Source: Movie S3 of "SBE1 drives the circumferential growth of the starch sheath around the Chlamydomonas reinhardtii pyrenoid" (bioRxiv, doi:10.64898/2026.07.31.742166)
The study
The authors use confocal microscopy of living Chlamydomonas reinhardtii, a single-celled green alga, to study how starch is arranged around the pyrenoid, the CO2-fixing compartment of the chloroplast. The pyrenoid has a Rubisco-rich matrix that can be surrounded by plates of starch, called the starch sheath.

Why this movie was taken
It follows pyrenoid starch in a cell that divides during imaging. The cells are otherwise wild type and express STA2-Venus, a tagged granule-bound starch synthase that marks starch (green). Magenta is chlorophyll autofluorescence, which shows the chloroplast. Cells were grown in minimal medium at high CO2 (3%), then put under an agarose pad at air-level CO2 (0.04%) in continuous light. There is a single panel, with images every 10 min. The printed clock runs from -160 to 320 min; 0 min is defined as full cleavage of the chlorophyll signal. The frames are probably maximum projections of a z-stack, as in the related figure, but this is not stated for this movie. Scale bar 5 µm.

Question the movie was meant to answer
What happens to the starch around the pyrenoid before, during and after cell division?

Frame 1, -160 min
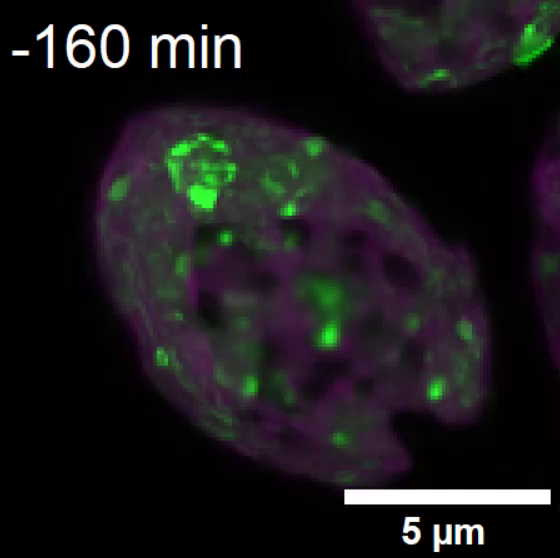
The cell is a single Chlamydomonas with one cup-shaped chloroplast, outlined by chlorophyll, and it has not yet divided. At the base of the cup sits the pyrenoid, a phase-separated Rubisco matrix crossed by thylakoid tubules that deliver CO2. From other work, starch plates around the matrix are thought to slow CO2 leakage, and the sheath forms mainly when CO2 is scarce; at high CO2, more starch lies as granules in the stroma. STA2 makes amylose within starch granules, so STA2-Venus reports where starch lies, though not directly how much there is.

These cells have just moved from 3% to air-level CO2, so the sheath may still be building when division begins. Division must split the chloroplast and share out the pyrenoid, which raises the question of whether the plates are inherited, dismantled or rebuilt.

At present the chloroplast is undivided. STA2-Venus marks a broken ring about 1.7 µm across, opposite a notch that is probably the mouth of the cup. Separate plate-like segments and one thick, bright mass suggest a sheath of uneven plates around one pyrenoid. A dimmer cluster beside it could be stromal starch or a second, smaller pyrenoid; without a Rubisco marker I cannot tell. Scattered puncta elsewhere are probably stromal granules.

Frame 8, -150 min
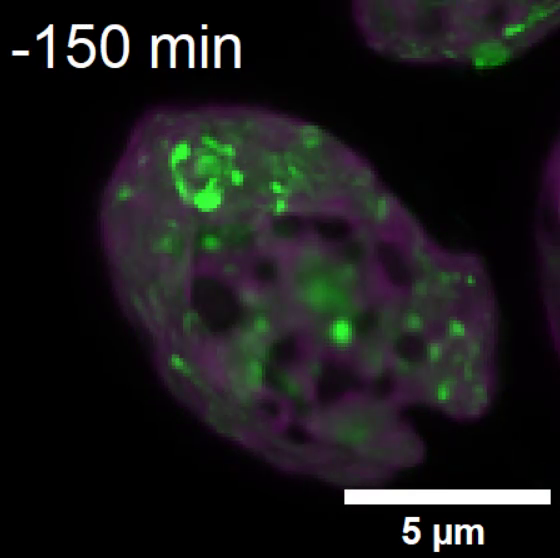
The cell keeps one undivided chloroplast and one sheathed pyrenoid, so neither plastid cleavage nor sheath breakdown is visible yet. The STA2-Venus ring holds its diameter, and its thick mass stays on the side facing the cell interior, so this is probably the same set of plates persisting over 10 minutes.

The ring now reads as fewer, more distinct pieces: a curved plate along one flank, short segments and a dot elsewhere, with gaps between them. A softer patch inside is probably a plate lying above or below the matrix and seen face-on, though some STA2 within the matrix is possible. Plates could be thickening or separating, but the puncta elsewhere and the neighbouring cell's starch also changed pattern, so slight turning or refocusing could explain this. The dimmer cluster nearby remains scattered and has not formed a ring, which gives no support to a second sheathed pyrenoid.

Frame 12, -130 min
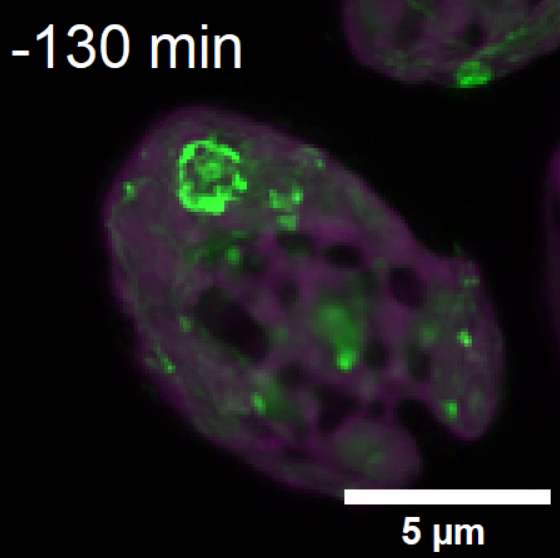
The sheath is becoming more continuous while the chloroplast stays undivided, so starch is probably still being built or rearranged around the pyrenoid in response to low CO2, with no sign of dismantling before division. Over 20 minutes the separate STA2-Venus pieces have given way to a nearly closed ring, and the thick mass facing the cell interior now reads as a broad curved plate. The ring's diameter barely changes, which fits plates extending along the matrix surface better than the matrix growing. STA2 redistributing over existing starch, or a slightly rotated pyrenoid, could look similar.

The inner patch persists with faint strands toward the ring, consistent with face-on plates and their edges, although signal inside the matrix remains possible.

The cluster beside it briefly formed a small arc, then returned to patches, so a second pyrenoid is still unproven. Fewer puncta show in one lobe near the notch; stromal starch may be declining, but movement out of view would do the same.

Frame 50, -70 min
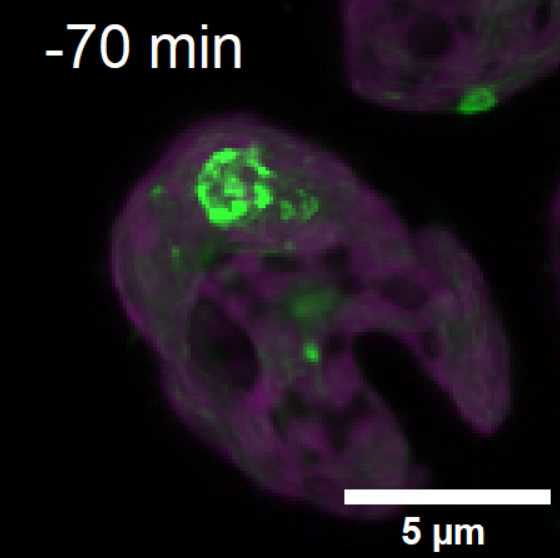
The sheath is being reinforced while the chloroplast probably starts to cleave, so division does not begin with dismantling of the plates. Total STA2-Venus around the pyrenoid has risen by roughly 45% since -160 min while the ring has widened only slightly, to about 1.9 µm. More signal now fills it, consistent with face-on plates being added or thickened; STA2 loading onto existing starch would look the same. The gap and outward-pointing piece on the side facing the neighbouring cluster are new and could be a tilted plate.

The notch has deepened from about 1.3 to 3.5 µm, fastest after -90 min, and now separates two long lobes, pointing toward the base where the pyrenoid still sits undivided. In Chlamydomonas, the cleavage furrow usually enters from the flagellar end; since only chlorophyll is seen, lobes drawing apart or the cell turning could add to this.

That cluster formed an arc at -110 min and a small ring at -90 min before breaking into patches again, so a small second pyrenoid is more plausible than I judged earlier. Puncta have fallen to about a third of their first number and have largely gone from both lobes, strengthening the case for stromal starch loss as the sheath grows, though movement out of view remains possible.

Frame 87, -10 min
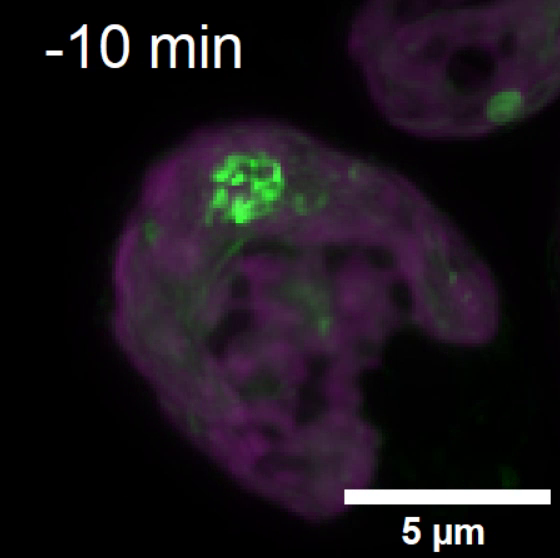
The sheath has passed its brightest and is beginning to loosen, yet the pyrenoid still holds one nearly full-sized shell, so full cleavage is only minutes away with the starch neither shared out nor dissolved. STA2-Venus around the pyrenoid peaked at -60 to -40 min, about 60% above its level at -160 min, and has since slipped by roughly a fifth. Between -50 and -20 min the inner patch gave way to several blocks within a still clear rim; by -10 min the rim too is patchier. Plates may be loosening ahead of pyrenoid division, but a turned cell could also blur them.

The gap between the lobes widened, and its inner end came from about 4.5 to 3.3 µm from the pyrenoid by -20 min, before one lobe shortened and drew back at -10 min. This could be a furrow advancing or the cup's mouth opening as the lobes rearrange, and a cleavage plane could be hidden in the projection.

The adjacent cluster has dimmed without becoming a stable ring, again weakening the case for a second pyrenoid. A smooth body about 1 µm wide at mid-cell, distinct at -90 min, has faded; it may be the eyespot, which is not inherited but forms anew each cell cycle (PMC3276157).

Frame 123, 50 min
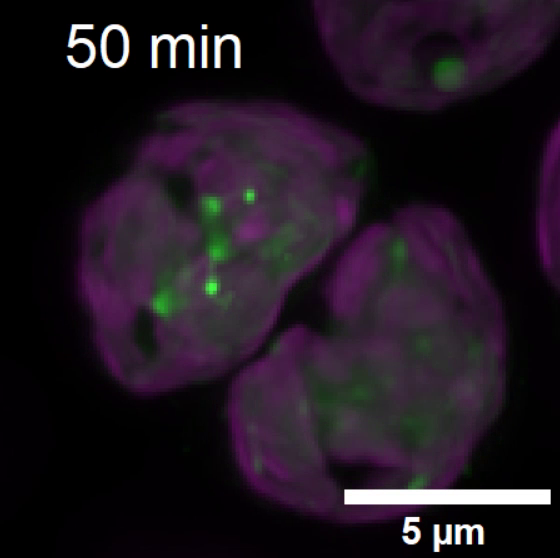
The chloroplast splits and the starch sheath comes apart, with nearly all its bright plates passing to one daughter rather than being shared. At 0 min a cleft opens on the flank beside the pyrenoid, and by 20 min two chloroplasts are clearly separate. The cell reoriented between -10 and 0 min as the earlier notch closed from view, so whether notch and cleft are parts of one furrow cannot be told. The STA2-Venus ring has already spread into separate blocks at 0 min, and by 10–30 min they are scattered over about 3–3.5 µm, roughly twice the old sheath's width. The patchy rim at -10 min was therefore probably real loosening.

In other cells, the Rubisco matrix dissolves before each chloroplast division and condenses shortly after (PMC13086578); losing that surface would probably release the plates, though Rubisco is unlabelled here. Scattering is fast; loss is slower. Between 20 and 50 min the blocks become fewer, smaller and dimmer, which suggests starch breakdown, although STA2 release could contribute. Bleaching alone fits poorly, because the mother's sheath brightened under the same imaging before -40 min. The neighbour's compact body is a weak comparison: it bulges from the chloroplast's outer edge and is probably an eyespot, not starch.

The sister holds only faint, diffuse STA2-Venus. Neither daughter has a sheath yet, though both chloroplasts are rounding up.

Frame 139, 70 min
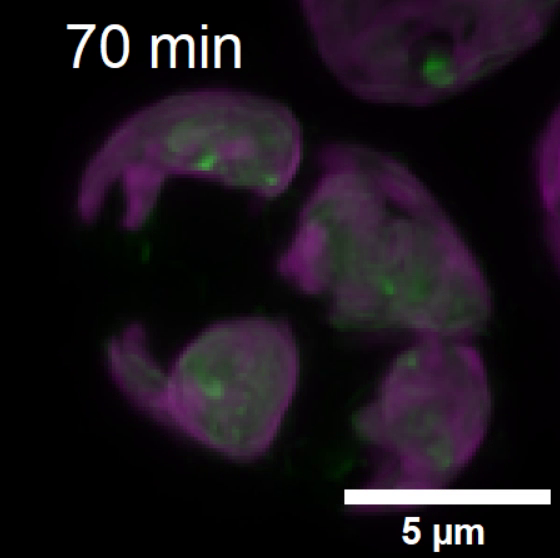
The mother cell goes straight into a second round of division, producing four chloroplast bodies rather than two. This is multiple fission, which is known in large, well-fed Chlamydomonas; in one imaged wild-type cell, the second division ended 44 min after the first (PMC13086578). Here, by 60 min the daughter that inherited the bright plates has split, while its sister is only indented; by 70 min the sister is two bodies still touching or joined at a narrow neck.

Because the plates had already scattered, this second cleavage shares them: at 60 min both halves of the plate-bearing daughter hold STA2-Venus blocks. Only one bright spot, a small one and a dimmer patch remain among these by 70 min, and the compact STA2-Venus signal in the whole group has halved since 50 min. The same imaging did not dim the mother's sheath while it was growing, so bleaching alone explains this loss poorly; starch breakdown is more likely, although STA2 release or rotation could contribute. The sister's halves carry only faint specks, and none of the four bodies shows a sheath.

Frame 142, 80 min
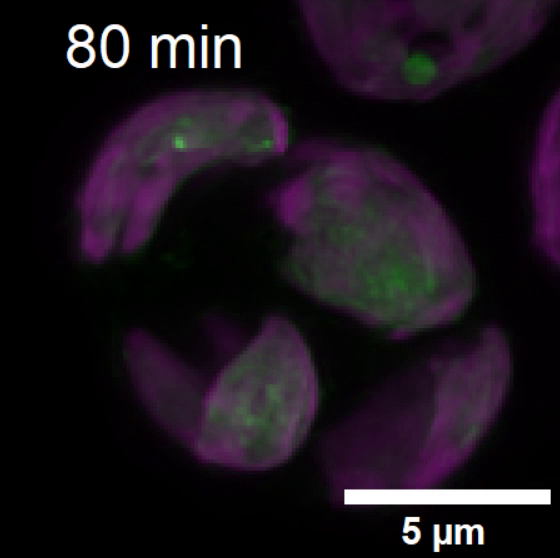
The second round of chloroplast cleavage is now complete: the neck that still linked the sister's two halves is gone, and a clear gap leaves four separate chloroplasts. Each is still changing shape or turning, as the lobes of a new cup show edge-on in some and face-on in others, so small shifts in starch position mean little here.

The inherited plates have dwindled further, and compact STA2-Venus in the group is now about a sixth of its level at 0 min. One descendant of the plate-bearing daughter keeps only a small bright spot and a fainter one at its end, while in the other the patch has given way to a fine mesh with specks. Bleaching under constant imaging would not be expected to act this abruptly, which again favours breakdown or STA2 release.

One of the sister's halves, which received almost no bright plates, now holds a broad, grainy STA2-Venus patch near the new division plane. This could be STA2 gathering where a pyrenoid is re-forming, or tiny new granules, but rotation could also have exposed it. It has no rim, so no sheath is visible in any of the four.

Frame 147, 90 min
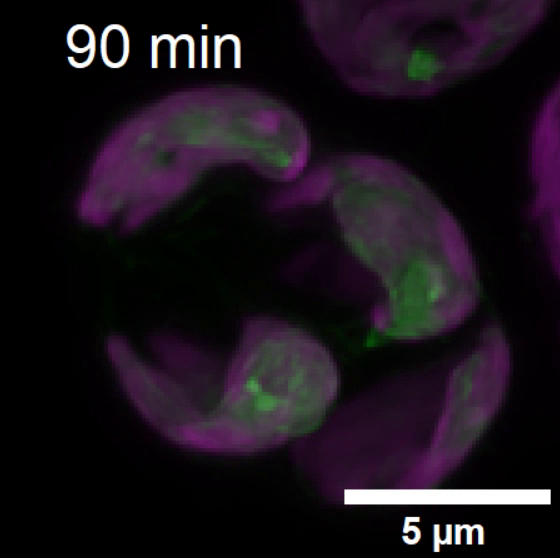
Starch-associated protein is now regathering at a single site in one of the four chloroplasts, probably where a pyrenoid is re-forming. In the sister's half that held the grainy patch, STA2-Venus has condensed into a brighter, nearly continuous body about 1.3 by 1.9 µm, beside the same division plane, with one brighter streak along its edge. Because this half received almost no bright plates, assembly from redistributed STA2 or new starch fits better than inheritance of old plates. The fill could be STA2 in or over a new matrix and the streak a first plate, but Rubisco is unlabelled, and this chloroplast has also turned from face-on to side-on, which could compact the patch.

The other three lag. One plate-bearing descendant gains two touching bright blobs within its mesh, either surviving plates turned into view or new starch; the other loses its brightest spot, keeping a streak and end spot. The remaining half stays faint. None has a closed sheath.

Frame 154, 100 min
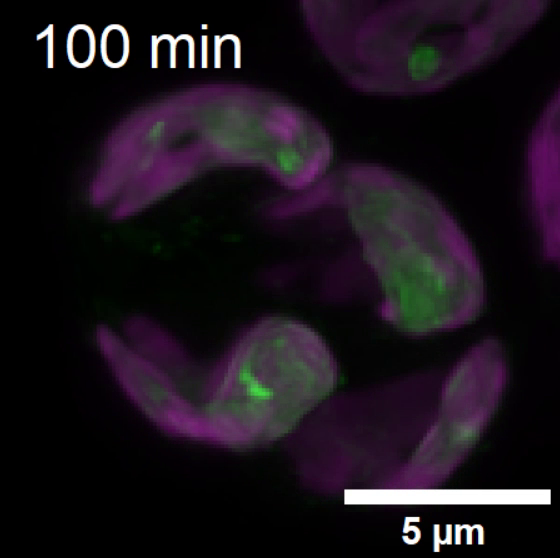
Starch is becoming more concentrated at discrete sites in at least two of the four chloroplasts, both of which descend from the plate-bearing daughter. In one, the two touching blobs have become a brighter bent rod of STA2-Venus about 1 µm long, as expected for a plate seen edge-on. In the other, the end spot has become a rounded body of roughly 0.6 µm while the streak beside it fades to haze. New starch on a surviving plate, or STA2 moving from the diffuse pool onto it, could explain both; turning plates edge-on would also brighten them, so net synthesis is unproven.

The sister's half that seemed furthest ahead has not progressed. Its STA2-Venus body is grainier and less sharply bounded, and its edge streak has shrunk to a weak speck, so my reading of a first plate was premature. The faintest half shows a small new spot. None has a ring, so no sheath is visible around any presumed new pyrenoid.

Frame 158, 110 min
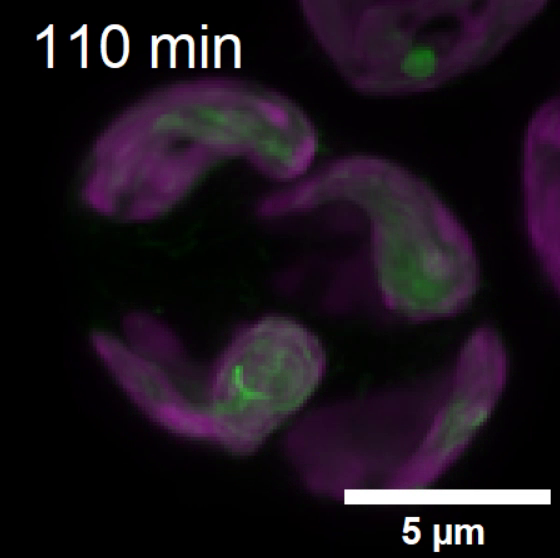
The four chloroplasts are still reorganising their starch, and the clearest candidate for a new sheath piece is in one plate-bearing descendant. Its bent STA2-Venus rod has become a thinner, sharply angled pair of arms, about 1.3 µm in total, whose hollow side faces a rounded area of faint mesh. Plates beginning to fit around a small re-forming matrix would look like this, but so would two old plates meeting at an angle, and Rubisco is unlabelled.

In the other plate-bearing descendant, the rounded end body has spread into dimmer streaks along the chloroplast's inner side, so I was wrong to read it as stable starch concentration; turning may have made it look compact.

The sister's leading half keeps a smooth, rimless patch at the same end, now more compact as that chloroplast turns side-on. Its persistence supports a fixed gathering site, not yet a sheath. In the faintest half, the new spot has become a patch about 1 µm long with a brighter edge, so STA2 is probably now gathering there too. None has a closed ring.

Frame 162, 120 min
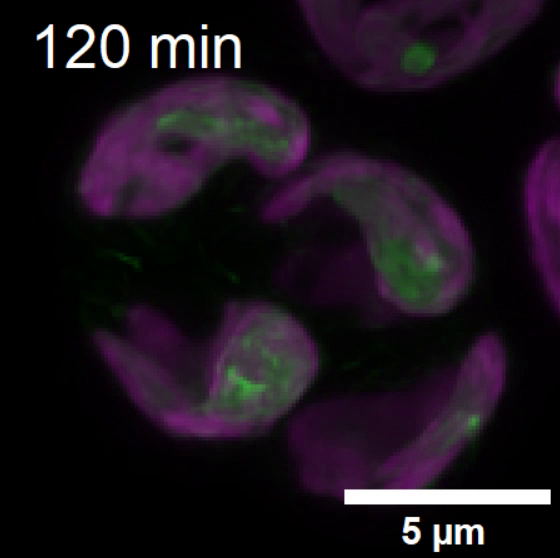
STA2-Venus stays gathered at the same sites in each of the four chloroplasts, but none has yet organised it into a sheath. In the bent-rod descendant, one arm has shortened, leaving a compact wedge about 1 µm long with specks across the surrounding mesh. This weakens my reading of plates fitting around a new matrix: the arms were more likely loose plates, now tilted or partly lost as the lobe changed shape.

The sister's leading half keeps its patch, now grainier with small dark gaps and a sharper bright spot at one side. Starch beginning to nucleate within a pool of STA2 could look like this, although an earlier spot here did not last. In the faintest half, the patch has thinned to streaks with one bright spot, so gathering there is not steadily increasing. The other plate-bearing descendant keeps its streaks.

Fine strands outside the chloroplasts are probably autofluorescence, perhaps mitochondrial, so not all faint signal need be STA2.

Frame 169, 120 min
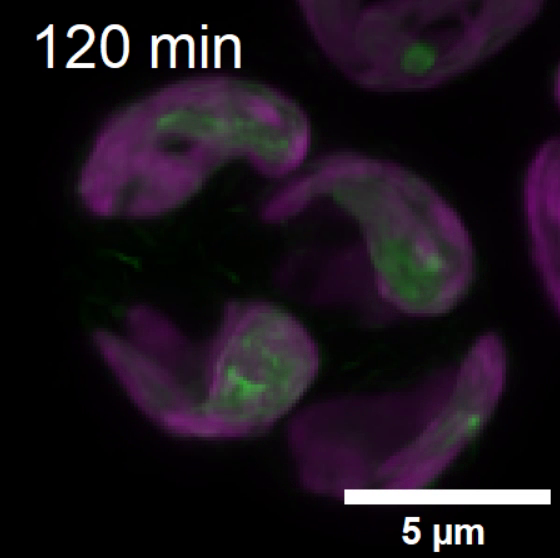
The four chloroplasts show no change here, because the clock still reads 120 min and this is the same time point repeated: every STA2-Venus body, streak and spot keeps its shape and place. No biological time has passed, so this neither supports nor weakens the idea that STA2 is gathering where pyrenoids re-form.

The state at 120 min therefore stands. All four chloroplasts hold STA2-Venus, from a broad patch in the sister's leading half to thin streaks with one bright spot in its faintest half, and none has a closed sheath. The next time point must show whether the small bright spots persist, as starch growing on a new matrix should, or vanish, as earlier ones did.

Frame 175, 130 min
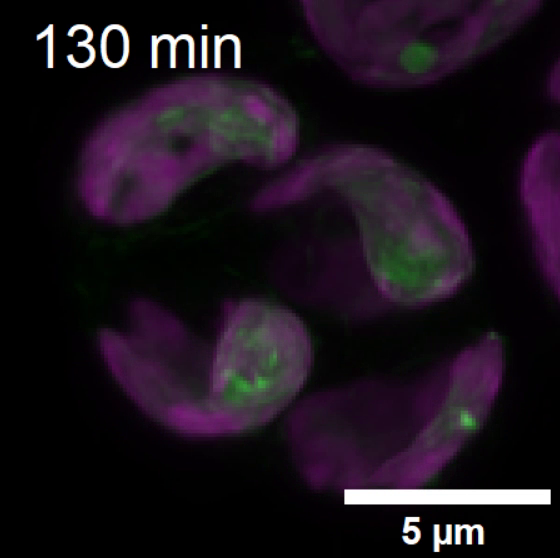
The four chloroplasts are still sorting starch at their gathering sites, and the bright spots now give a split answer. In the faintest half, the spot persists and becomes a brighter body about 0.4 µm across, which fits a small granule or plate growing in place, although STA2 loading onto existing starch would look the same. In the sister's leading half, the sharp spot is gone while the patch stays at the lobe's end, so that spot was probably not a stable starch nucleus; the patch itself remains the durable feature.

In the bent-rod descendant, the wedge has separated into two or three bright pieces, and with the nearby specks they partly outline a dimmer area about 1.3 µm wide. Small plates may be settling around a re-forming matrix, which revives an idea I had weakened, but the arc is open and may be chance. In the other plate-bearing descendant, STA2-Venus shifts from a streak toward a broader mesh near one end. No closed sheath exists yet.

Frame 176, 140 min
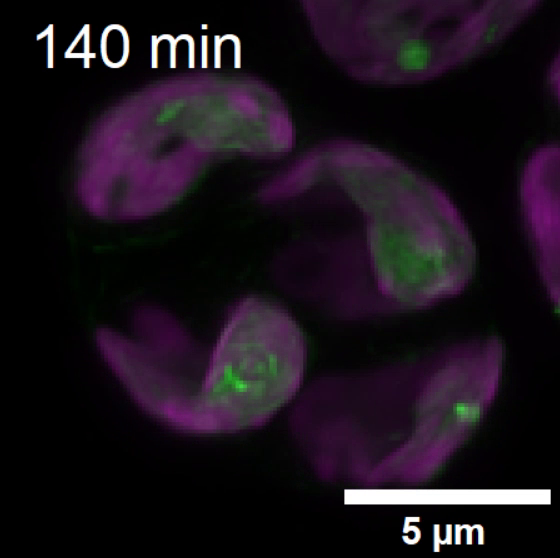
Starch is holding its place at discrete sites in three of the four chloroplasts, while the fourth keeps only a broad pool of STA2-Venus. In the faintest half, the small body persists for another 10 minutes and widens to about 0.6 µm with two lobes, which strengthens the case for a granule or plate growing there, or a second one forming beside it.

In the bent-rod descendant, the bright pieces have regrouped into a branched cluster, and with a thin piece opposite and faint curved strands they still flank a dim area about 1 µm wide. Its persistence makes chance less likely and fits small plates around a re-forming matrix, but the outline remains open.

In the other plate-bearing descendant, the dull streak sharpens into a bar about 0.7 µm long as the mesh fades to haze. STA2 could be moving onto a plate, or the plate may have turned edge-on; the neighbour's compact body also brightens slightly, so focus could contribute. The sister's leading half keeps its grainy, rimless patch.

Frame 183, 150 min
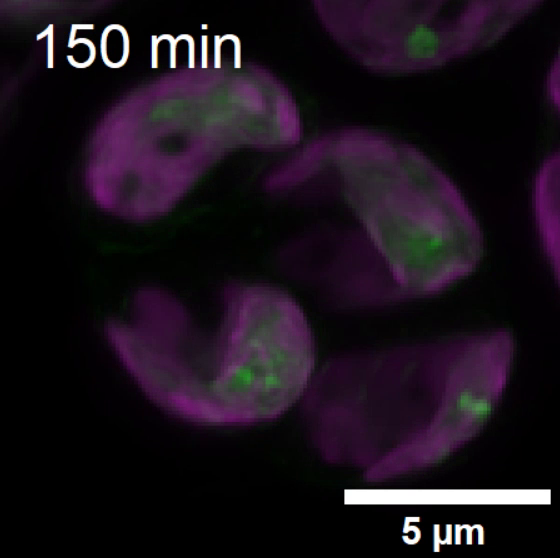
Starch is persisting and enlarging most clearly in the faintest half, while the other three chloroplasts are still rearranging theirs. In that half, the two-lobed STA2-Venus body lengthens from about 0.6 to 0.8 µm and its lobes become more distinct, now 20 minutes after it stood out as one body. Growth of two neighbouring granules or plates fits best, although turning could separate lobes that previously overlapped.

In the bent-rod descendant, the branched cluster has resolved into two compact spots, and the strands that flanked the dim area are largely gone. Its lobe has also changed shape, so the pieces may simply be seen from another angle, but my outline of a re-forming matrix is weaker again.

In the other plate-bearing descendant, the bar has faded back into patchy mesh, so it was probably not a growing plate. The sister's leading half draws its broad patch into a smaller area with one brighter spot, possibly STA2 condensing there. The neighbour's compact body dims slightly, so focus may contribute. None has a closed sheath.

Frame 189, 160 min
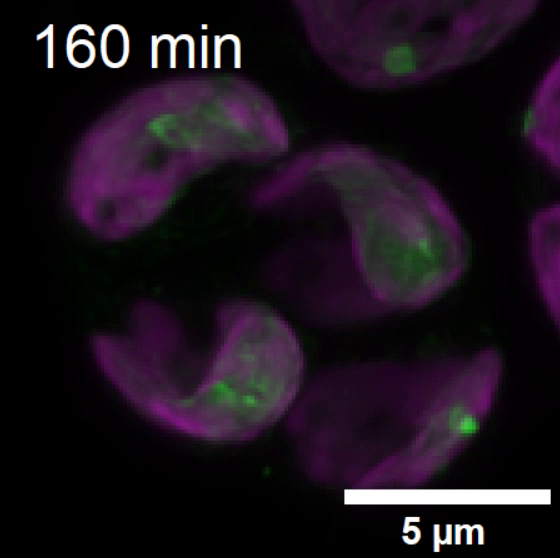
Starch keeps its place at small sites in three of the four chloroplasts. In the faintest half, one lobe of the two-lobed STA2-Venus body is now a brighter spot about 0.45 µm across, while the other dims to a shoulder. This could be one granule growing or loading STA2 faster than its partner, but lobes overlapping as the chloroplast turns would look similar, so lengthening is no longer supported.

In the bent-rod descendant, both spots persist and the inner one is more elongated, consistent with small plates remaining there. In the other plate-bearing descendant, the soft patch sharpens into a bent piece beside a small dark gap, perhaps a plate edge, though earlier features here did not last.

The sister's leading half rounds up at its base, and its patch spreads to nearly 2 µm with one small edge spot, so my suggestion that STA2 was condensing there was premature. This may be a broad STA2 pool around or within a re-forming matrix. None has a closed sheath.

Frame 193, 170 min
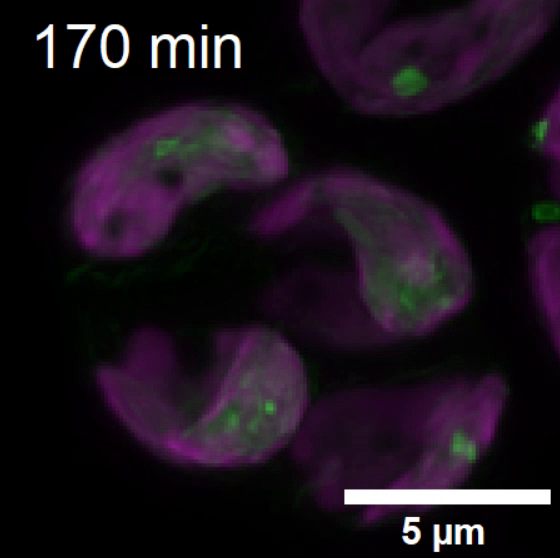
Starch is staying in discrete pieces in all four chloroplasts, and the sister's leading half is now probably beginning to organise its broad STA2-Venus pool. Its smooth patch breaks into several short, brighter segments, some along the edge, as expected if starch pieces are nucleating around a re-forming matrix. They form no continuous rim, and earlier spots here did not last. The neighbour's compact body also looks brighter, so better focus could have revealed existing texture.

The faintest half again shows two lobes of similar brightness, together about 0.7 µm long. Last time's single bright spot was therefore more likely overlapping lobes than one granule outgrowing its partner, and two persistent granules or plates fit best.

In the bent-rod descendant, the inner spot persists while the brightest outer spot now lies farther away; it could be the same piece moved or a different one brightening. In the other plate-bearing descendant, the bent piece compacts into a block about 0.6 µm long. None has a closed sheath.

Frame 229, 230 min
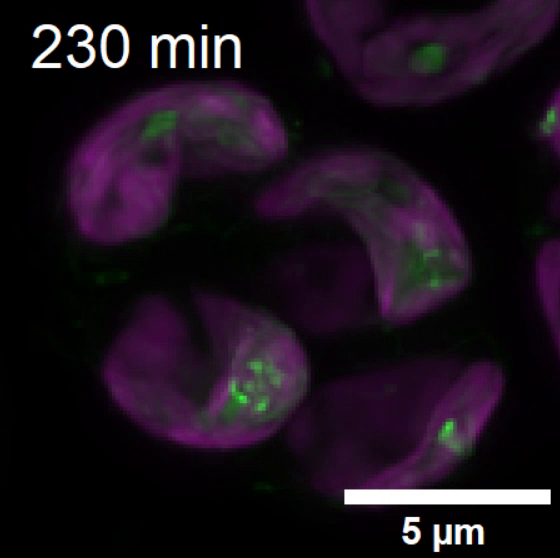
Starch is now assembling most clearly in the bent-rod descendant, probably as many small pieces around a re-forming pyrenoid matrix. Its few STA2-Venus spots multiplied to about seven by 180 min, and their summed signal roughly doubled between 200 and 230 min, leaving bright dots and short segments packed into a cluster about 1.3 µm across, loosely surrounding dimmer gaps. The neighbour's compact body does not brighten with it, so focus alone explains it poorly. New nucleation fits best, although STA2 loading onto small surviving fragments is possible.

The faintest half keeps its two-lobed body, with one lobe now brighter and a dim curved edge extending beside it. In the other plate-bearing descendant, the block stays in one place at 0.6–0.9 µm with little change in brightness, so it persists without clear growth. It may be starch, but a smooth, single body of this kind could also be a new eyespot, which forms anew each cell cycle (PMC3276157). A dim round body about 0.5 µm wide, seen since about 200 min in the far lobe of the sister's leading half, is a similar candidate.

The leading half lost its segments by 200 min and regained small spots at 210–230 min, so I called its organisation too early. None has a closed sheath.

